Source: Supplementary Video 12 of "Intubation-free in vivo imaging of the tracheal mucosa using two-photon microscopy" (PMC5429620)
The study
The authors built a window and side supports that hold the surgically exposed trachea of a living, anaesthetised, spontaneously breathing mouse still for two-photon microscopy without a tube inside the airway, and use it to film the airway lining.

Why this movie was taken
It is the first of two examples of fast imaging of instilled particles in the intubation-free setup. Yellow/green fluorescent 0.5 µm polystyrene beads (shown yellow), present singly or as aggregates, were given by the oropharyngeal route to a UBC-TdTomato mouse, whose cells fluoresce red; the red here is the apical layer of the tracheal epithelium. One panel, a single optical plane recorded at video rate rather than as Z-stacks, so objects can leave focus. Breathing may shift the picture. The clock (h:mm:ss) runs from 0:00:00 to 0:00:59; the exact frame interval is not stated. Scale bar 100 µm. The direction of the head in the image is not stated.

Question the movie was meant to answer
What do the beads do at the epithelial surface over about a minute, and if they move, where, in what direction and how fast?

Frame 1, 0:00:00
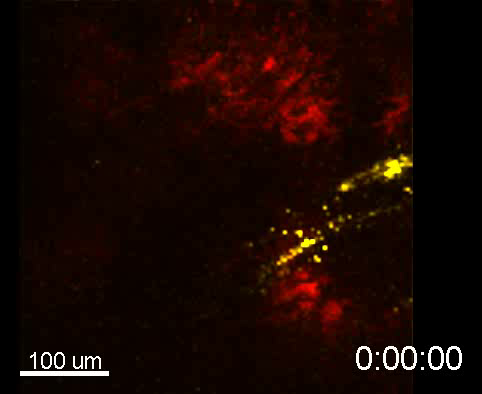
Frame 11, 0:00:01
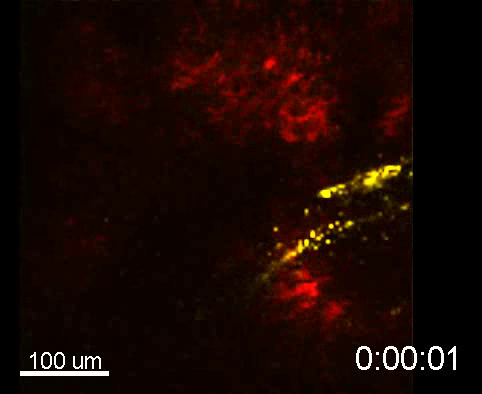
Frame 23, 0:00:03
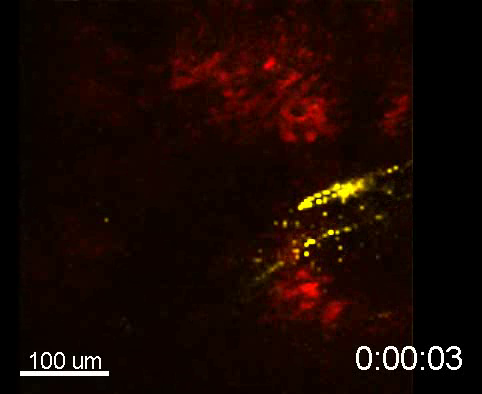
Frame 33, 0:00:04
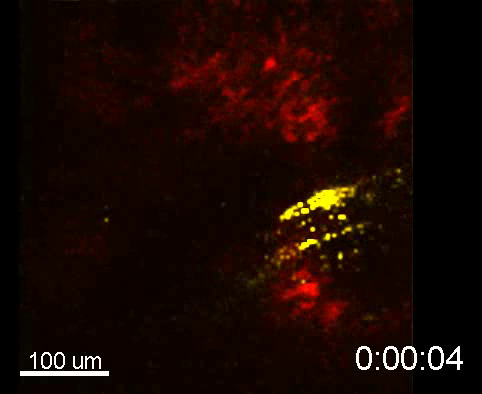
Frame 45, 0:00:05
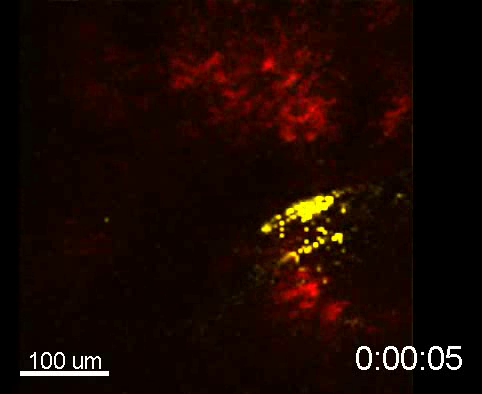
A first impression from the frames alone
The route drifts sideways toward the lower patch; later loads do not strictly repeat the first path. Compared at the same position along the flow, the first aggregate passes well clear of the lower patch. The second mass and third batch pass closer, the fourth and the chain closer still, and from about frame 449 many beads cross the patch itself. By eye the total sideways shift is several tens of micrometres, perhaps about 80. The entry point shifts the same way: the first strand enters between the patches and the final chain enters beside the lower patch. This revises my earlier note that loads repeat one fixed route, since the bend recurs but the lane carrying most cargo migrates. Loose beads already used a lane near the lower patch at the start, so part of the change is the upper lane emptying. Possible causes are a moving upstream source of mucus, lane-by-lane clearance of the instilled dose, a carrying layer that sinks along a curved wall, or focus drift that selects different lanes.

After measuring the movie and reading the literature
Bead stream shifts sideways; focus may change too
In one movie of a mouse windpipe the main bead stream shifts sideways over a minute, as the authors already report for bead rafts, but a second stream jumps the other way late on while the tissue image also changes, so part of the shift may be a change of focal plane.

Instilled beads in this living mouse trachea ride the mucociliary flow from the right edge to the lower left, between two red epithelial patches. The first reader saw the main lane move toward the lower patch. One thing cannot be tested: the movie has a single plane, so bead height and sideways position are not separable. Everything below comes from one field.

The near lane does shift. Its median crossing moves 44-55 µm at three of three columns between frames 121-240 and 440-517, and the first aggregate and last beads lie about 80 µm apart across the flow. Tissue displacement is at most about two pixels. In the best-filled window the flow keeps its direction (27-35°) and speed (20-26 µm/s) in six of six periods. Beads change streamline; the flow does not turn.

It is not one migrating route, however. Entry slides inside one strand until about frame 258, then switches to a lane beside the lower patch that already carried beads at the start. Beads over the patch rows were common at frames 31-90, nearly vanished, and returned.

A sparse far lane was missed. It is nearly flat to frame 439, then steps 22 µm the opposite way (80 linked segments, 31 after the step). Meanwhile the red image changes steadily and unequally: the far patch gains contrast and the lower one dims. A change in wall height or tilt relative to the plane is my preferred inference, because it could bring beads near both patches into focus. Against it, the red change is gradual while the far lane steps, the lower patch edge hardly moves, and bin-to-bin agreement is weak. New beads arriving in another lane, or a thinning carrier layer, remain possible.

Among other movies, one of two intubation-free bead films repeats the lateral movement. In Video 10 the raft crosses the field at about 16 µm/min while vessels move under five pixels. In Video 13 the beads and strings move together, so it is not a lane shift. In the intubated control, beads stay within about two pixels.

The paper already states that rafts show slow lateral movement and that beads leave the focal plane; Fig. 3b shows this for Video 10. It does not quantify Video 12. Later work describes oblique, discrete streams on the mouse tracheal wall.

Conclusion: a real shift of about the stated size, wrongly described as one migrating route. Raft movement is already reported; lane emptying is seen, and a focus change is probable but untested. Interest is low.

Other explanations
1. Raft movement and a moving or changing upstream source alone, the far-lane step being a newly arrived group of beads. For: authors' statement, Video 10, early entry slide, the far lane steps rather than drifts. Against: does not explain the red change, which would be coincidental. About 25%.

2. Focus or tilt drift alone. For: red image change, lanes part late, authors note beads leave focus. Against: entry slides in frames 1-258 while the tissue correlation is still about 0.95 or more. About 8%.

3. Carrying layer thins, so later beads ride lower and focus only where tissue nears the plane. For: lanes part; Video 10 goes from a deep bead band to beads at the surface. Against: does not explain the red change; no Z data here. About 10%.

4. Lateral image motion. Excluded: about 2 px at most.

5. Turning flow. Excluded within about 8° where enough beads were present.

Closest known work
Nearest: PMC5429620 (source, opened) states slow lateral raft movement in the same setup; it does not measure it in Video 12. 
PMC8959816 (passages opened): beads on the mouse tracheal wall travel in rafts or streams at different rates, often non-linear and oblique; no lane shift over time in those passages. 
PMC6170422 (passages opened): mouse tracheal rafts and streams; no lateral drift in those passages. 
PMC10661087 (passages opened): model of mucus strands turning across the flow in larger animals; only a lead for the Video 13 strings. 
Left as new: only the numbers for this movie and the late opposite step, which may be optical.

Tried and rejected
My earlier wording that the two lanes diverge throughout is narrowed: linked segments show a nearly flat far lane, then a late step. The far-near correlation (rho -0.62, p = 0.01) is mostly that shared late change. My earlier counting of Video 13 as a repeat is withdrawn. Nearest-peak displacements locked onto zero and were discarded; a check returned nothing; a check was used, ignoring nearly empty windows with implausible speeds. Video 10's red depth centroid also falls (89 to 42 px), so depth is not constant there and its Z values were not used. Vessel motion there (under 5 px) is small against the raft's 182 px.

